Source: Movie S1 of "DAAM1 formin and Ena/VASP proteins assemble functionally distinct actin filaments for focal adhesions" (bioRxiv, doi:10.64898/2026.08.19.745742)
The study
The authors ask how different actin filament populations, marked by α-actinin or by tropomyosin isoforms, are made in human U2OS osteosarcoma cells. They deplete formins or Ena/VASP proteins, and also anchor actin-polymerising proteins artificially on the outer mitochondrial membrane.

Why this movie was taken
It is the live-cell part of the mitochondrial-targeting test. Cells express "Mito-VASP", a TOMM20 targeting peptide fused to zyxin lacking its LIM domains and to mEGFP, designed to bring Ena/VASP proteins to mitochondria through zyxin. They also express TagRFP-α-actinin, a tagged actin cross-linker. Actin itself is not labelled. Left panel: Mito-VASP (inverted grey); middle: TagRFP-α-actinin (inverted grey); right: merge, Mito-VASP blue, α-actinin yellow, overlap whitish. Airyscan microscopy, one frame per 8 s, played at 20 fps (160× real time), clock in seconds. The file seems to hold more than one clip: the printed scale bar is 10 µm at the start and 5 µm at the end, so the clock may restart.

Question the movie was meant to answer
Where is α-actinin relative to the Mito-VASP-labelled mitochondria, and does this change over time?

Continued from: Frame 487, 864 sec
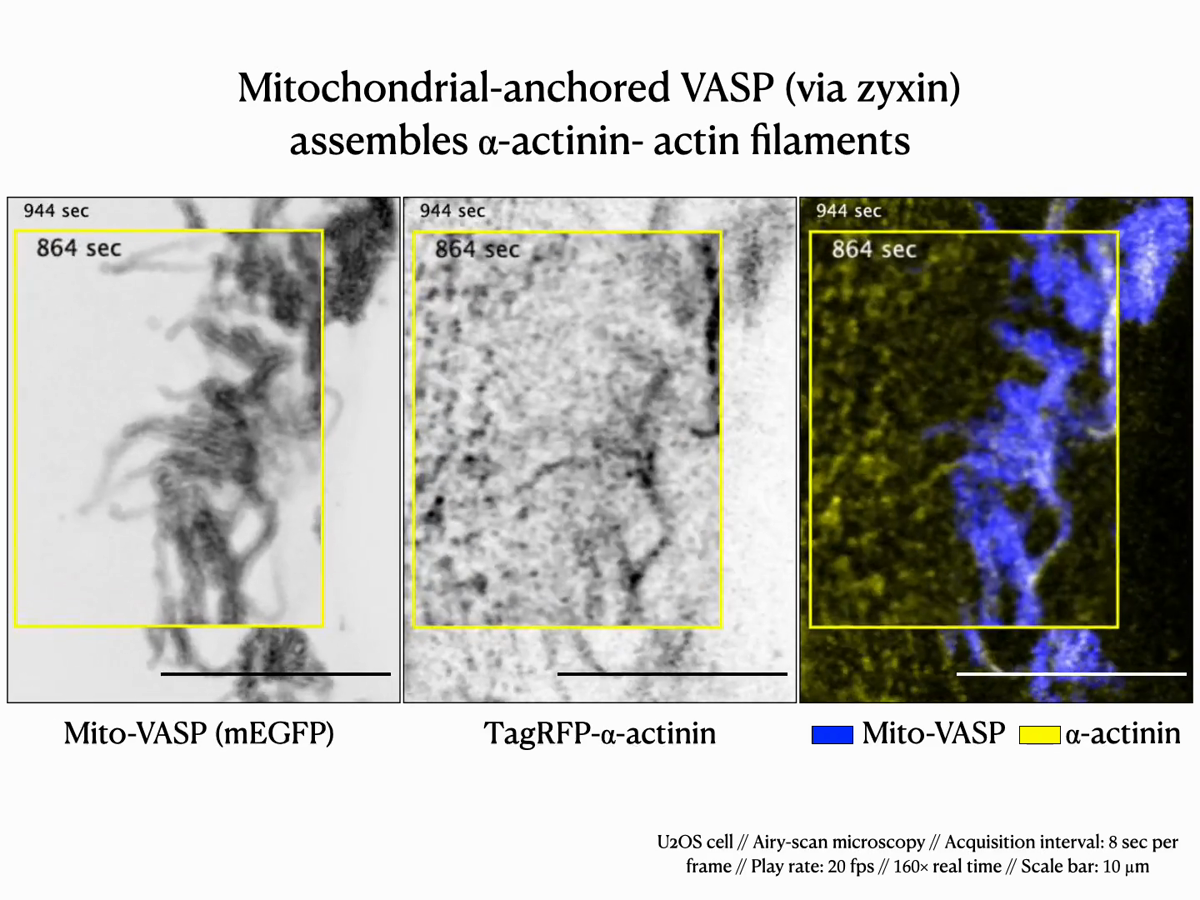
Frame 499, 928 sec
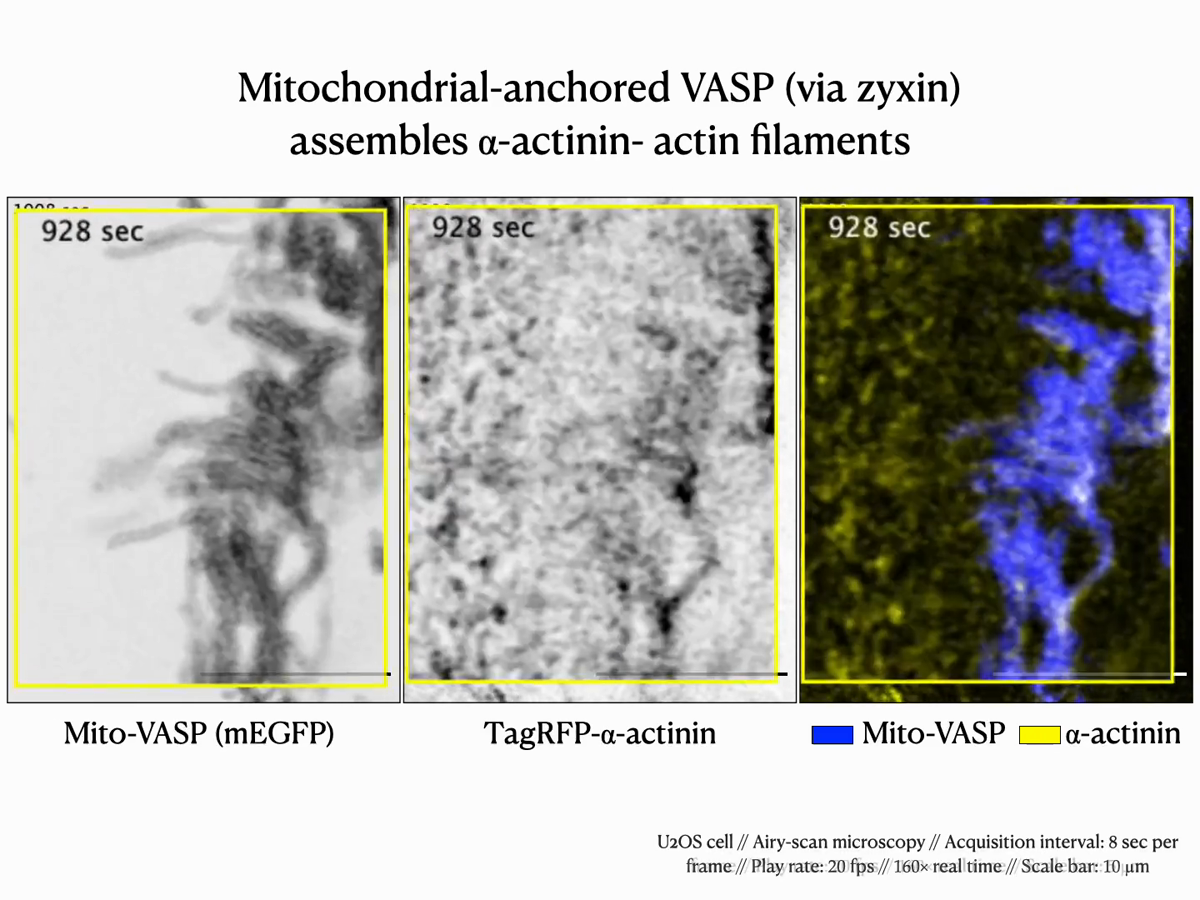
The mitochondria keep their α-actinin mainly where membranes meet, while filament strands among the sideways tubules prove short-lived. The outward-curving strand is clear at 864 s and still traceable at 896 s, then breaks into faint, puncta-like remnants by 928 s, although the Mito-VASP tubules remain fanned out. As it fades, a shorter, faint α-actinin segment lies along the uppermost tubule at about 896–928 s. Anchored machinery therefore does not hold one strand steadily. Probably its filaments lose cross-links or disassemble while others gather nearby, although a small focus shift could also dim so thin a structure.

Over the same minute, α-actinin becomes more prominent at the two ends of the tubule loop, where it joins neighbouring mitochondria, and the curved limb between keeps a thinner trace. The apparent growth in size is the inset enlarging, but the uneven change along the loop is not. Filaments may be gathering where VASP-bearing membranes face each other from several sides.

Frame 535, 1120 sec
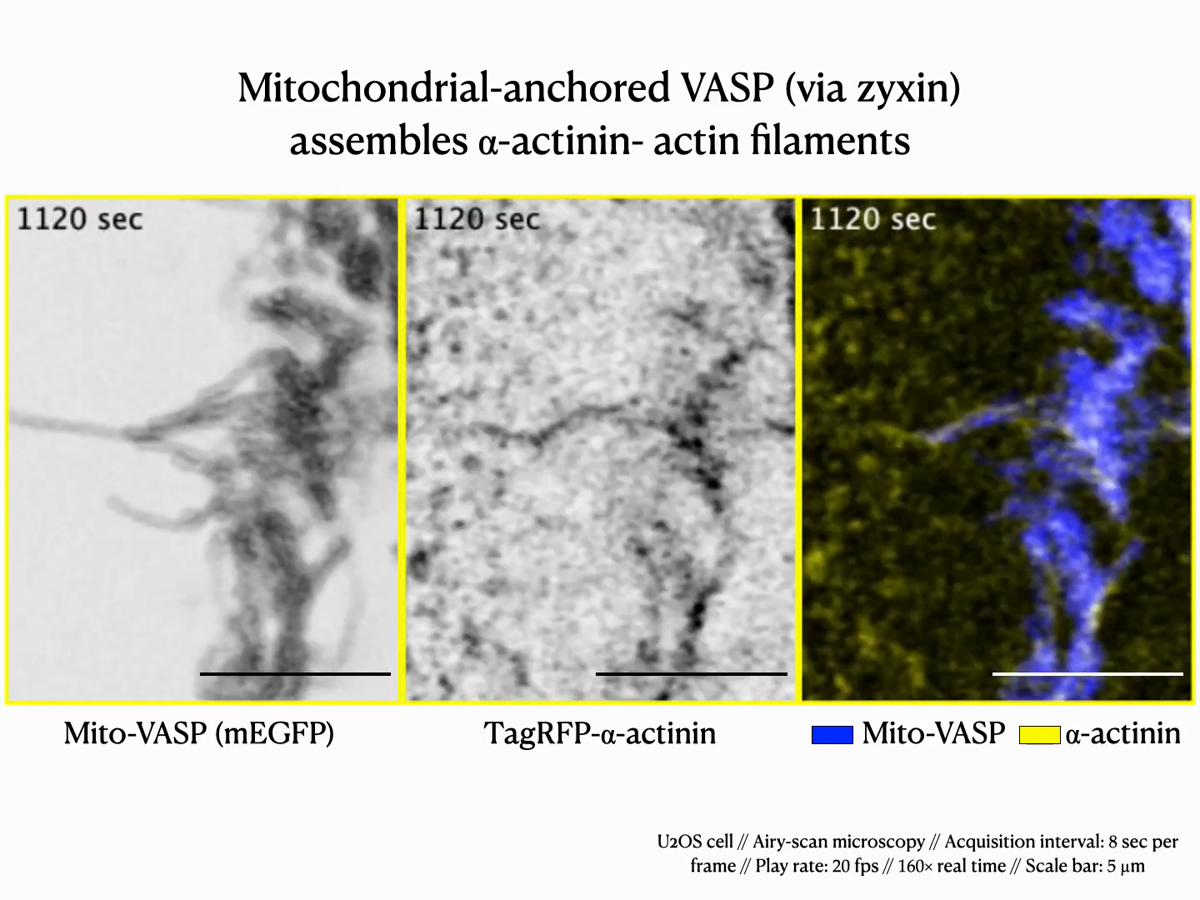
The mitochondria regain an α-actinin strand along their sideways tubules and gather those tubules into a taper. Faint, broken traces along the upper tubules at about 944–1024 s become a continuous strand by 1088–1120 s, about 4–5 µm long and running from the cluster past the taper onto one tubule. Bleaching or enlargement cannot explain this gain within an already enlarged view, so it supports renewed assembly, probably VASP-driven elongation plus cross-linking, though capture of existing filaments or refocusing remains possible.

The trace returns while the tubules are still spread, and their convergence is clearest by 1120 s. That order suggests cross-linked filaments help zip membranes together. Meanwhile one tubule extends about 2 µm beyond the strand's outer end, so its extension does not need an α-actinin-rich bundle and motor pulling could also align the tubules.

Within the middle cluster, the compact α-actinin patch gives way to a beaded line along its length. The tubule loop opens at its upper end by about 1070 s, through detachment, fission or leaving focus, while its lower α-actinin persists, so that enrichment does not need the closed loop.

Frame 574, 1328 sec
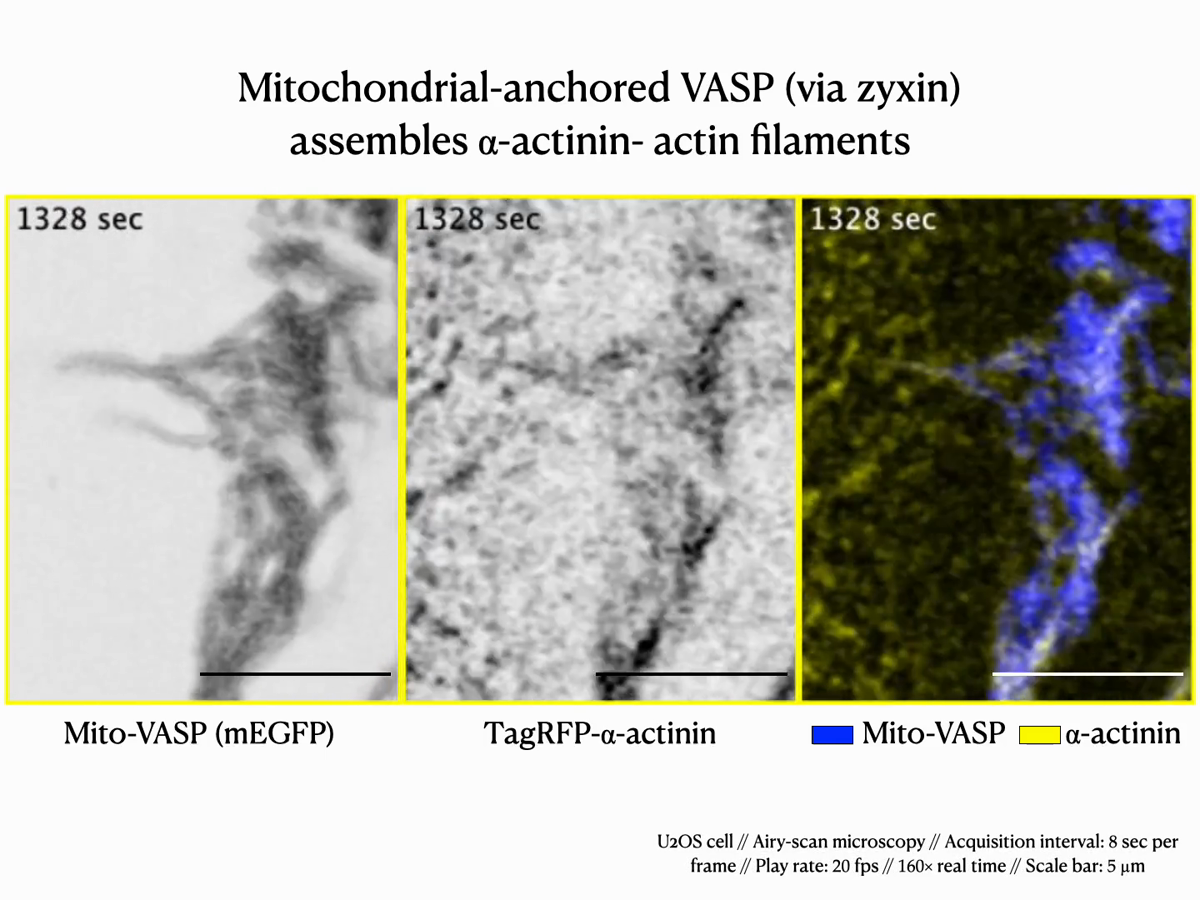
The mitochondria keep an α-actinin strand along their sideways tubules, but its length and density fluctuate. As the tubules splay by about 1144–1152 s, α-actinin concentrates in a dense arch where they still run together near the cluster, while the separate tips carry little. The strand is dense again over 3–4 µm at 1208 s, before the tubules reconverge around 1232 s, then thins by 1250–1288 s, extends toward their tip by about 1296–1312 s and weakens again by 1328 s. The strand thus survives splaying and can thin despite convergence, so tubule spacing alone does not set it. Local filament elongation, cross-link loss or sliding along the membranes could each contribute, and small focus changes could add to it.

Elsewhere the enrichment also shifts. α-Actinin in the middle cluster sharpens from a beaded patch into a line along its edge by 1296–1328 s. The lower bundle forms a nearly continuous α-actinin strand by 1232 s, then by 1328 s separates into a segment at the side branch and a denser one at its narrowing base. This probably reflects redistribution within a dynamic filament bundle, perhaps with thick mitochondrial contacts stabilising α-actinin better than lone tubules.

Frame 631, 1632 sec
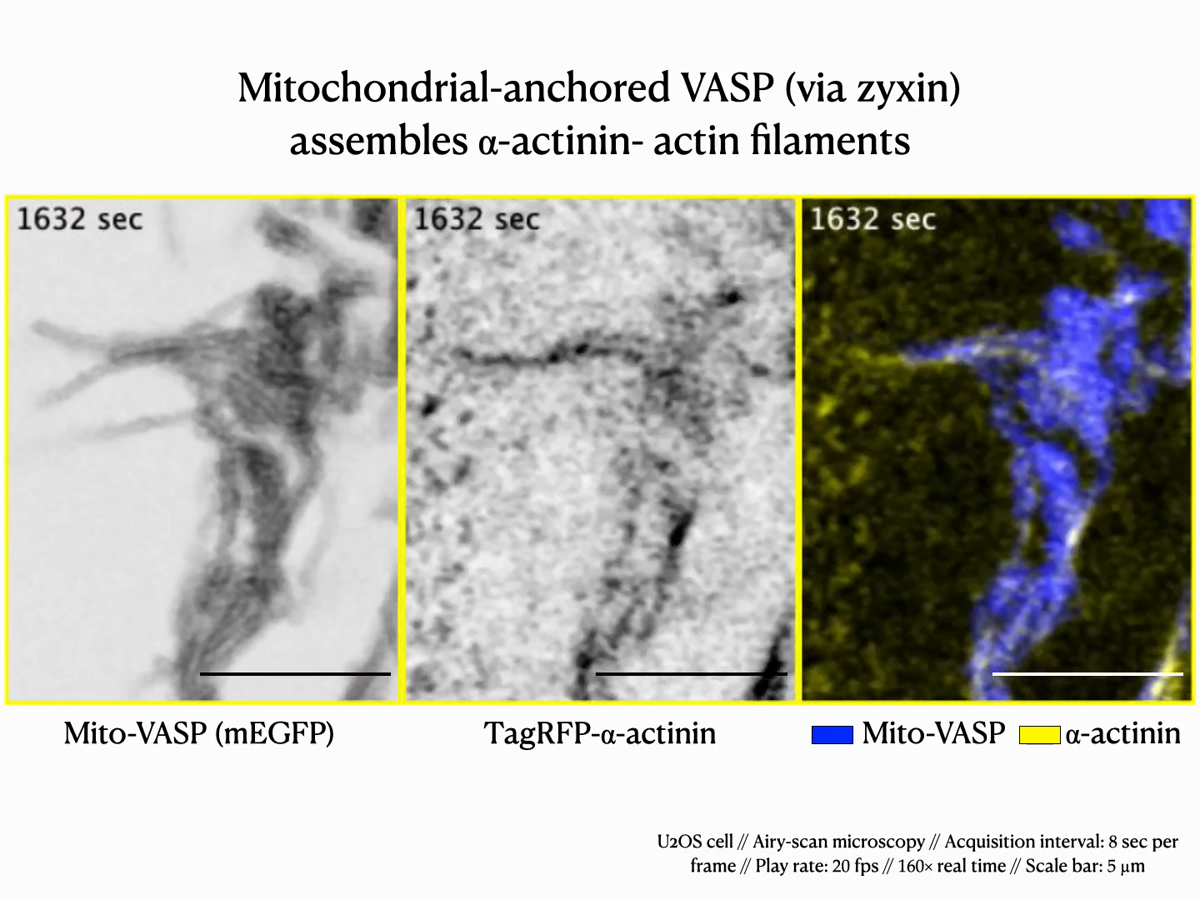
The sideways mitochondrial tubules strengthen their α-actinin strand to its densest state of the movie. It gains about half in contrast by 1368 s as the tubules draw into a taper, spans about 5 µm by 1376–1408 s, and is densest near the cluster at about 1460–1550 s, when the tubules are most tightly aligned. It persists for more than four minutes, but with brief dips near 1448 and 1568 s when the outer part becomes grainy or faint. This fits renewed VASP-driven elongation plus cross-linking, though gathering of existing filaments remains possible.

When the tubule tips fork apart by 1584–1632 s, the strand's outer part is thin but again reaches about 5 µm, its end running between the diverging arms. Filaments there probably persist without close membrane contact, and direct zyxin binding explains that part poorly. Once built, the bundle evidently tolerates some tubule separation.

Meanwhile, the middle cluster's α-actinin line disperses into a diffuse patch, while the lower side branch condenses its α-actinin into a short rod and the base loses density. My suggestion that thick contacts stabilise α-actinin best therefore weakens; parallel alignment may matter more than mitochondrial bulk.

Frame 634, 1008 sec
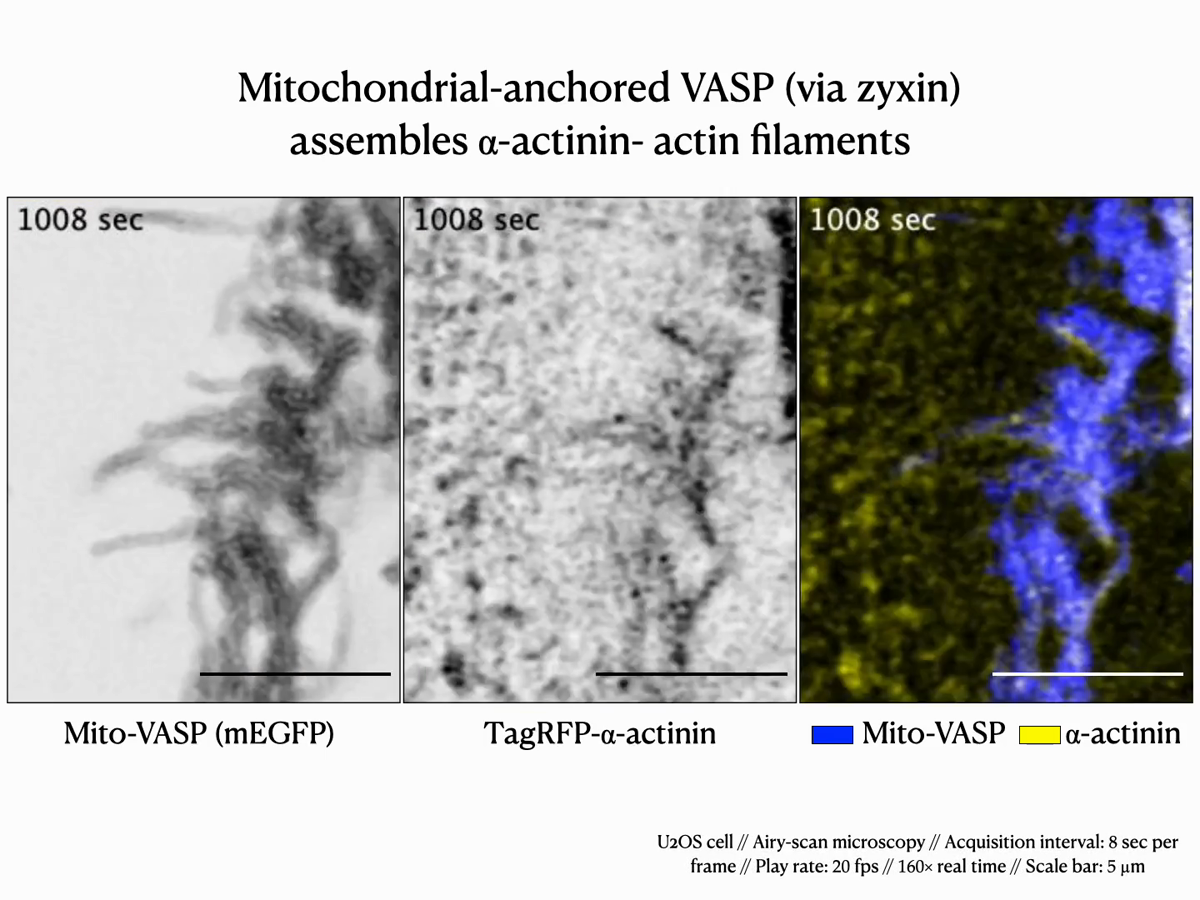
The mitochondria have not dismantled their strand in one step: the enlarged clip has restarted, and 1008 s is an earlier state, so this is no independent repeat. Read forward from 1008 to 1632 s at the same magnification, the fanned sideways tubules begin with only faint, broken α-actinin and end with a continuous strand about 5 µm long, while puncta in the mitochondria-poor cytoplasm weaken. Bleaching cannot produce that local gain, which fits VASP-driven elongation plus cross-linking, though capture of existing filaments remains possible.

The curved limb of the tubule loop already carries a thin α-actinin trace at 1008 s, so the short rod later seen on the lower side branch probably concentrated from existing filaments, perhaps with some new growth.

A short α-actinin strand also borders the upper mitochondrial branch, partly in a gap with little Mito-VASP. Filaments there probably extend off or between membranes, so direct zyxin binding explains that part poorly.

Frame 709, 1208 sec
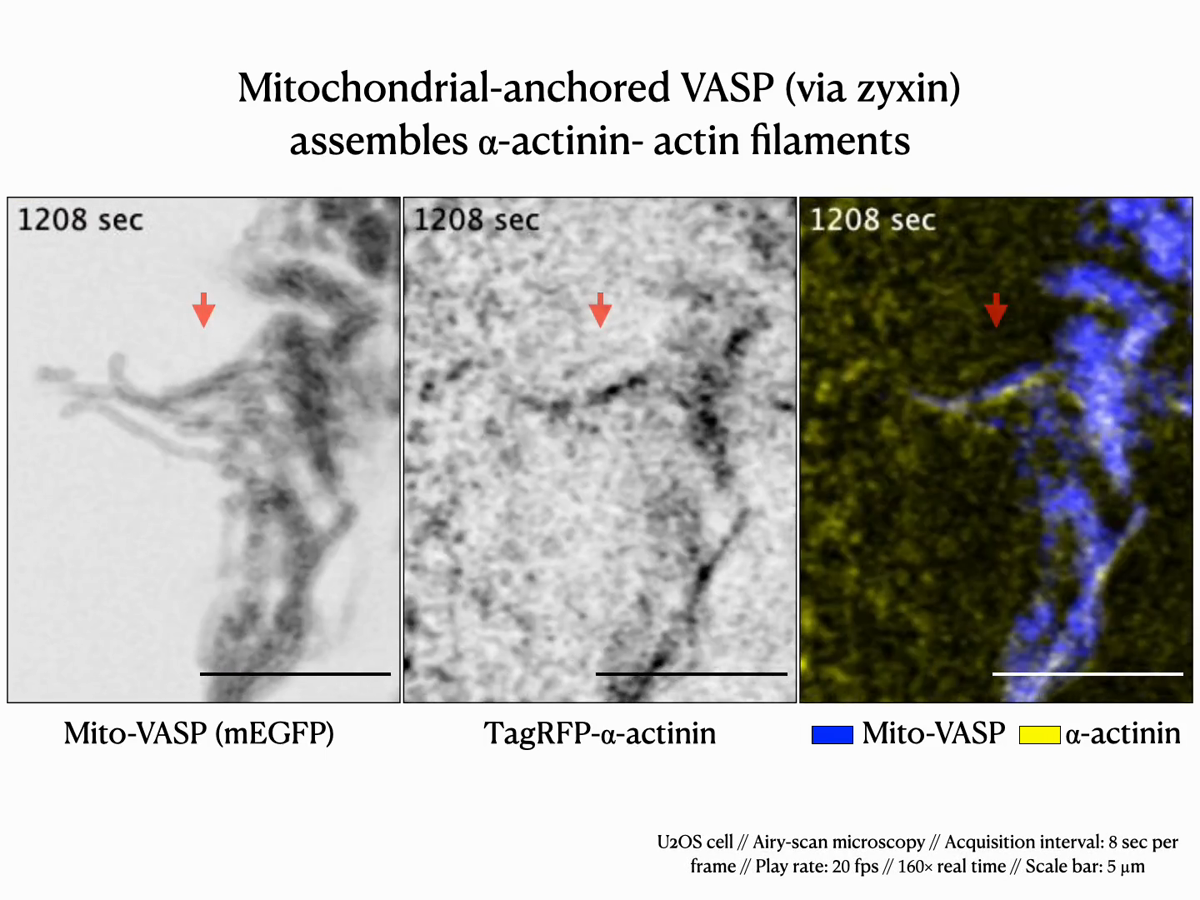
The mitochondria rebuild an α-actinin strand along their sideways tubules and keep remodelling it. This is a replay, so not an independent event. From a faint, broken trace at 1008 s, the strand becomes traceable for several micrometres by 1072 s, concentrates into a shorter arch by 1144 s, thins by 1176 s and is dense again over about 3.5 µm by 1208 s. It persists while the tubules splay, so close spacing of their tips is not needed to keep it.

At 1208 s α-actinin is strongest where the tubules run together, while their forked tips carry Mito-VASP with little α-actinin. Aligned membranes probably favour filament elongation and cross-linking, or filaments hold them aligned.

The lower loop opens by about 1070 s, and its freed limb is straight soon after. α-Actinin is then densest at the limb's base, and becomes a continuous, even strand along it only by about 1176–1208 s. A stiff cross-linked bundle could straighten the tubule, but the order does not require it, and release of tension or motor pulling could do the same.

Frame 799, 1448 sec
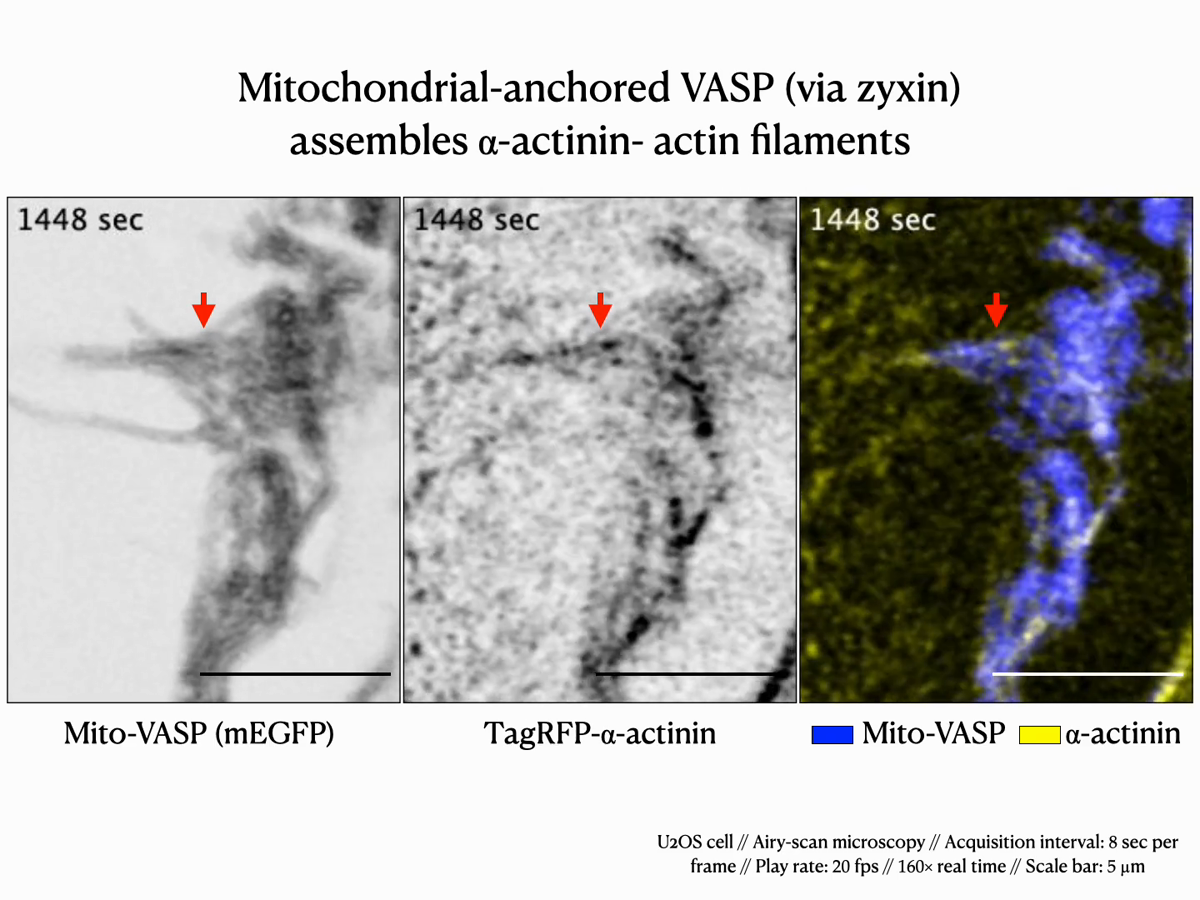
The mitochondria let the α-actinin strand on their sideways tubules thin and then strengthen it again after the tubules have drawn together. The dense arch of 1208 s weakens by about 1250–1288 s as the tubules converge, lengthens briefly near 1296–1312 s, and is weak again at 1328 s despite their alignment. It then gains about half in contrast by 1368 s and reaches almost 5 µm at 1408 s. Apposed VASP-bearing membranes therefore probably support filament elongation and cross-linking but do not guarantee them; capture of existing filaments remains possible. A long single tubule below stays nearly free of α-actinin, and a faint α-actinin arc in the cytoplasm beneath it carries no Mito-VASP, so ordinary filaments also lie close by and could be captured.

By 1448 s the strand is again shorter and grainier, so it fluctuates within a minute even while the tubules stay together.

Elsewhere, α-actinin concentrates into dense beads along the edge of the middle cluster. The lower limb, straight and free-ended at 1208 s, bends back toward that cluster while its continuous strand breaks into segments. Probably its bundle loses cross-links or is locally severed, becoming more flexible.

